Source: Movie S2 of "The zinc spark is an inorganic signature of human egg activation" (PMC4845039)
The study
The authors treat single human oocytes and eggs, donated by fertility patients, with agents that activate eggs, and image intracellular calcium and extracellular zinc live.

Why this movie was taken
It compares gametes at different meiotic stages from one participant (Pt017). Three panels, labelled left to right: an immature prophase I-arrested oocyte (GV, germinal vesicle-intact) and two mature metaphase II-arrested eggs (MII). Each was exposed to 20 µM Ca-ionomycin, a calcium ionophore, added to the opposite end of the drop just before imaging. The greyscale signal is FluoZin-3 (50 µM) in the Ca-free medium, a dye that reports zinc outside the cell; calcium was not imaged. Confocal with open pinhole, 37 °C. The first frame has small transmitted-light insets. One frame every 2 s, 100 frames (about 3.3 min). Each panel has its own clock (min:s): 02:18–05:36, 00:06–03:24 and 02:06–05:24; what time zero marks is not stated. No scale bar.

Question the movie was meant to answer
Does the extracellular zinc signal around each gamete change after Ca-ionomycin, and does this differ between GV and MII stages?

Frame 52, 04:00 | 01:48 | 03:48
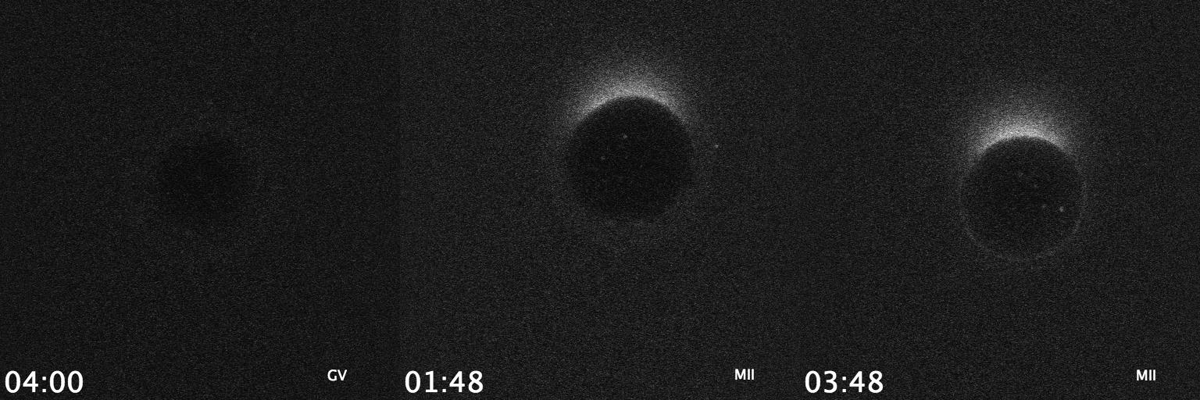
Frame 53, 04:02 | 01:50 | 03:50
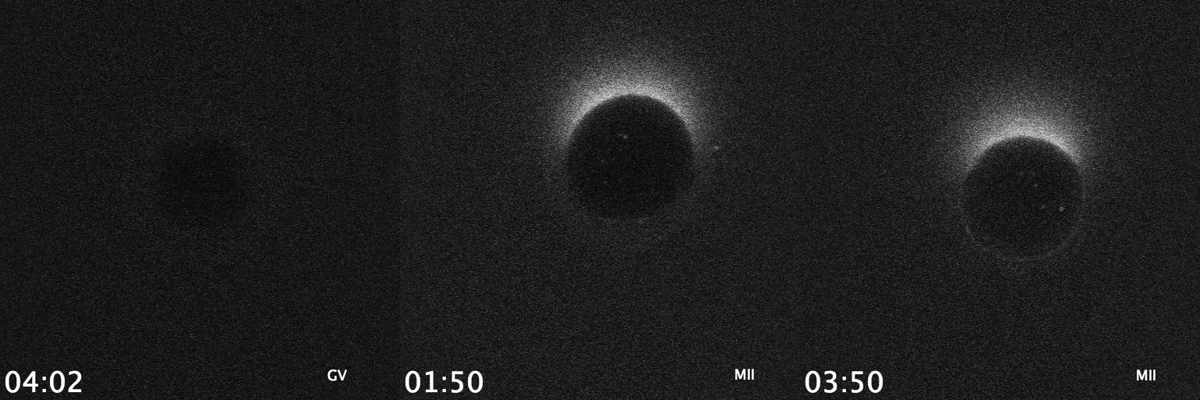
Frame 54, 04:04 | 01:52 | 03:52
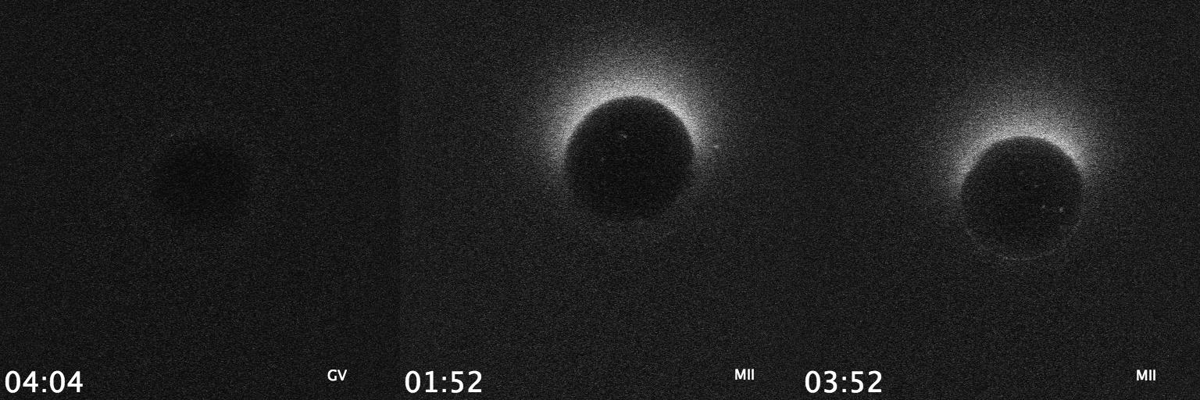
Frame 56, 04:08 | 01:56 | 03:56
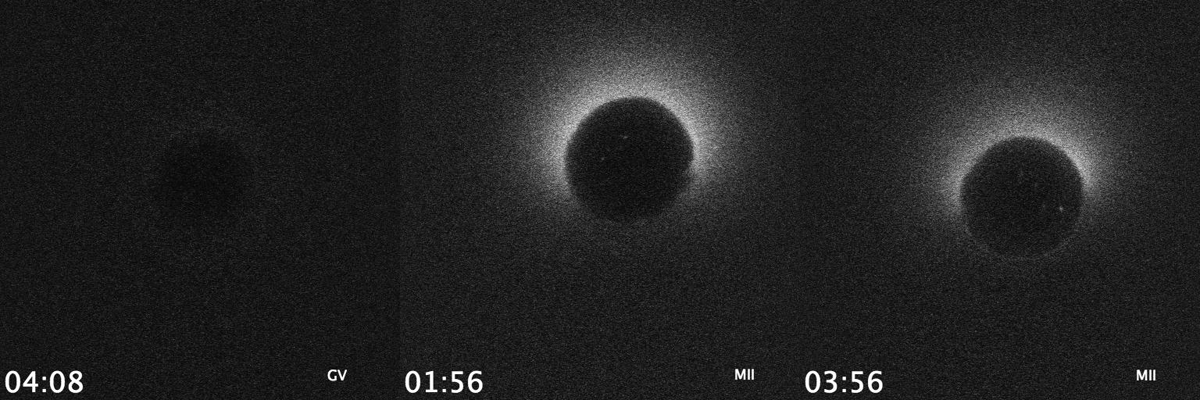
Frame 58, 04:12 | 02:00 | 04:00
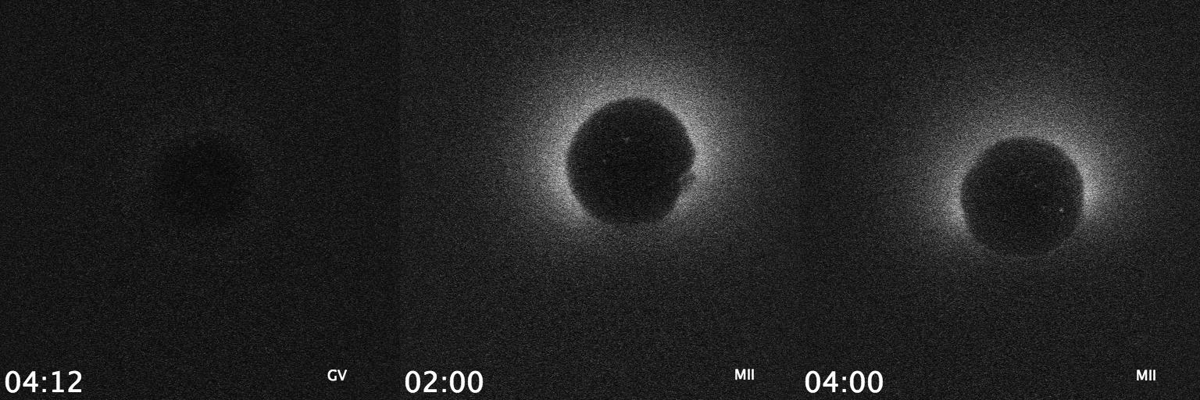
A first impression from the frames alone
The zinc spark is a sweep that starts on one side and converges opposite, not a simultaneous whole-surface burst. In both MII eggs FluoZin-3 first rises against one side, then tightly along both flanks, then in a cap at the opposite pole, where it outshines the faded crest. Spillover from the crest cannot make a brighter far pole, so local secretion must be moving. Exocytosis timed by a calcium wave is well established in eggs. The same starting side in both eggs makes a shared external cue, probably the ionophore gradient, likely, but the movie cannot separate an ionophore front from a self-propagating calcium wave.

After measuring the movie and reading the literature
Zinc release sweeps across human eggs
When a calcium-carrying drug is added at one end of the drop, zinc leaves a human egg first on one side and last on the opposite side, over roughly 10 to 24 seconds in the four gametes measured, probably because the drug washes across the egg; the one immature oocyte filmed did the same about 30 times more faintly.

The observation is right in 2 of 2 mature eggs. Extracellular zinc appears first against the top of the egg, moves down both flanks and closes at the bottom. With drift corrected this takes about 16 s and 23.5 s. When the bottom flares it is about three and seven times brighter than the fading top. A diffusion model shows that a one-sided burst cannot do this and a moving source can.

The reader missed one thing. The single immature oocyte, plotted in the paper as nearly flat, makes the same sweep: same direction, 19-21 s, and 30-35 times fainter in matched rings. The pattern passes a permutation test (p 0.001), and quiet windows do not show it. Its timing differs from the neighbouring panels, so it is not bleed.

The cause is not tested. No movie marks the drug, moves its source or raises calcium evenly, and calcium was not imaged here. The best guess, about 65%, is that the ionophore front washes across the egg. The drug was put at the far end of a long shallow drop. All 5 gametes that can be seen, from three participants, start at the top or top-left, although polar bodies point differently. In Movie S1, one egg, strong calcium hugs the rim and reaches the far rim before the centre.

Some measurements do not help this reading. A wave running over the surface fits the arrival times about as well as a flat front in two of three gametes, ties in all three if it starts out of focus, and is slightly better for early calcium in S1. Weak calcium in S1 crosses the centre about 3 s before the far rim. Slower sweeps do not strictly follow later arrivals. A self-propagating surface wave triggered by first contact therefore keeps about 27%.

The paper prints the sweep in Figures 1A and 1F and averages it away in its traces; it does not describe or measure it. The nearest known result is the single zinc wave around fertilized frog eggs. Ionomycin is known to raise calcium first at the cortex in starfish oocytes.

So the sweep is real and probably imposed largely by dosing; it should not be taken as the natural behaviour of a fertilized human egg. By inference, whole-ring rise times and peaks partly measure how fast the drug crosses. What is left as new is small: the timing in these three gametes, and one immature oocyte that releases little zinc but in the same order.

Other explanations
1. Self-propagating surface or cortical calcium wave started by first contact with drug, about 27%. For: arc fits tie or slightly win; in S1 low-level calcium crosses the centre before the far rim. Against: strong calcium stays at the rim and reaches the far rim before the centre (1 egg); the one GV oocyte keeps the same axis and similar duration, though GV calcium was not imaged. A mixed case (front plus store release) is not excluded.
2. Egg-intrinsic axis (polar body or vesicle polarity), about 3%. Against: same image side in 5 of 5 although polar bodies differ. Polarity may change amplitude: MII-1 dips at 100-120 deg (94-98 vs 120-144), but the polar body sits in that ring.
3. One-sided burst spread by diffusion or flow, under 2%. Against: a check in both MII eggs; MII-2 also exceeds its earlier maximum. MII-1 does drift downwards during the spark, so some flow exists.
4. FluoZin-3 reporting incoming calcium or ionophore, about 2%. Against: light decays outward from the egg surface, and GV shows about 30 times less under the same drug. No zinc chelator control was imaged for this.
5. Scan, drift, saturation or splice artefact, under 1%.

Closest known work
Nearest: PMC7423145 (passages opened): Xenopus eggs are 'enveloped by a singular wave of extracellular zinc' after sperm addition (16 of 20 eggs). Same: moving zinc release. Differs: frog, sperm trigger. Left as new: timing and axis in 2 human MII eggs and 1 GV oocyte under ionophore.
- PMC4845039 (source, opened): shows the sweep in Fig 1A and 1F, does not describe or measure it.
- PMC13669407 (passages opened): restates the single Xenopus zinc wave.
- PMC4796984 (passages opened): one mouse IVF egg, spark in the hemisphere opposite sperm entry, related to vesicle distribution. One-sided, no sweep described.
- PMC3377674 (passages opened): ionomycin raises starfish oocyte calcium at the cortex, then the centre. Same outside-in calcium, no zinc.
- PMC6310882 (passages opened): live cortical granule release in mouse eggs; timing, no direction found.
- PMC4315321 (Que 2015): not in the open collection, unread.
No searched paper was found to measure a directional zinc sweep in a mammalian egg; closed papers are not covered.

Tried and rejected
- First GV test (thin ring, wrong radius) was negative; wider rings were positive and passed a permutation and baseline test.
- My first GV-to-MII ratio (40-50 fold) used unmatched rings; matched rings give about 30-35 fold. Corrected.
- First S1 circle was too small and mixed calcium with zinc; refitted.
- S1 zinc amplitude and the local calcium-to-zinc lag are not used: pseudocolour, a bright polar body, and both dyes under 488 nm.
- Flat front against surface arc: not separable.
- Sweep time against arrival delay: dropped as evidence, order broken by the GV oocyte.
- Scan, drift, saturation, repeated frames and pure diffusion rejected.

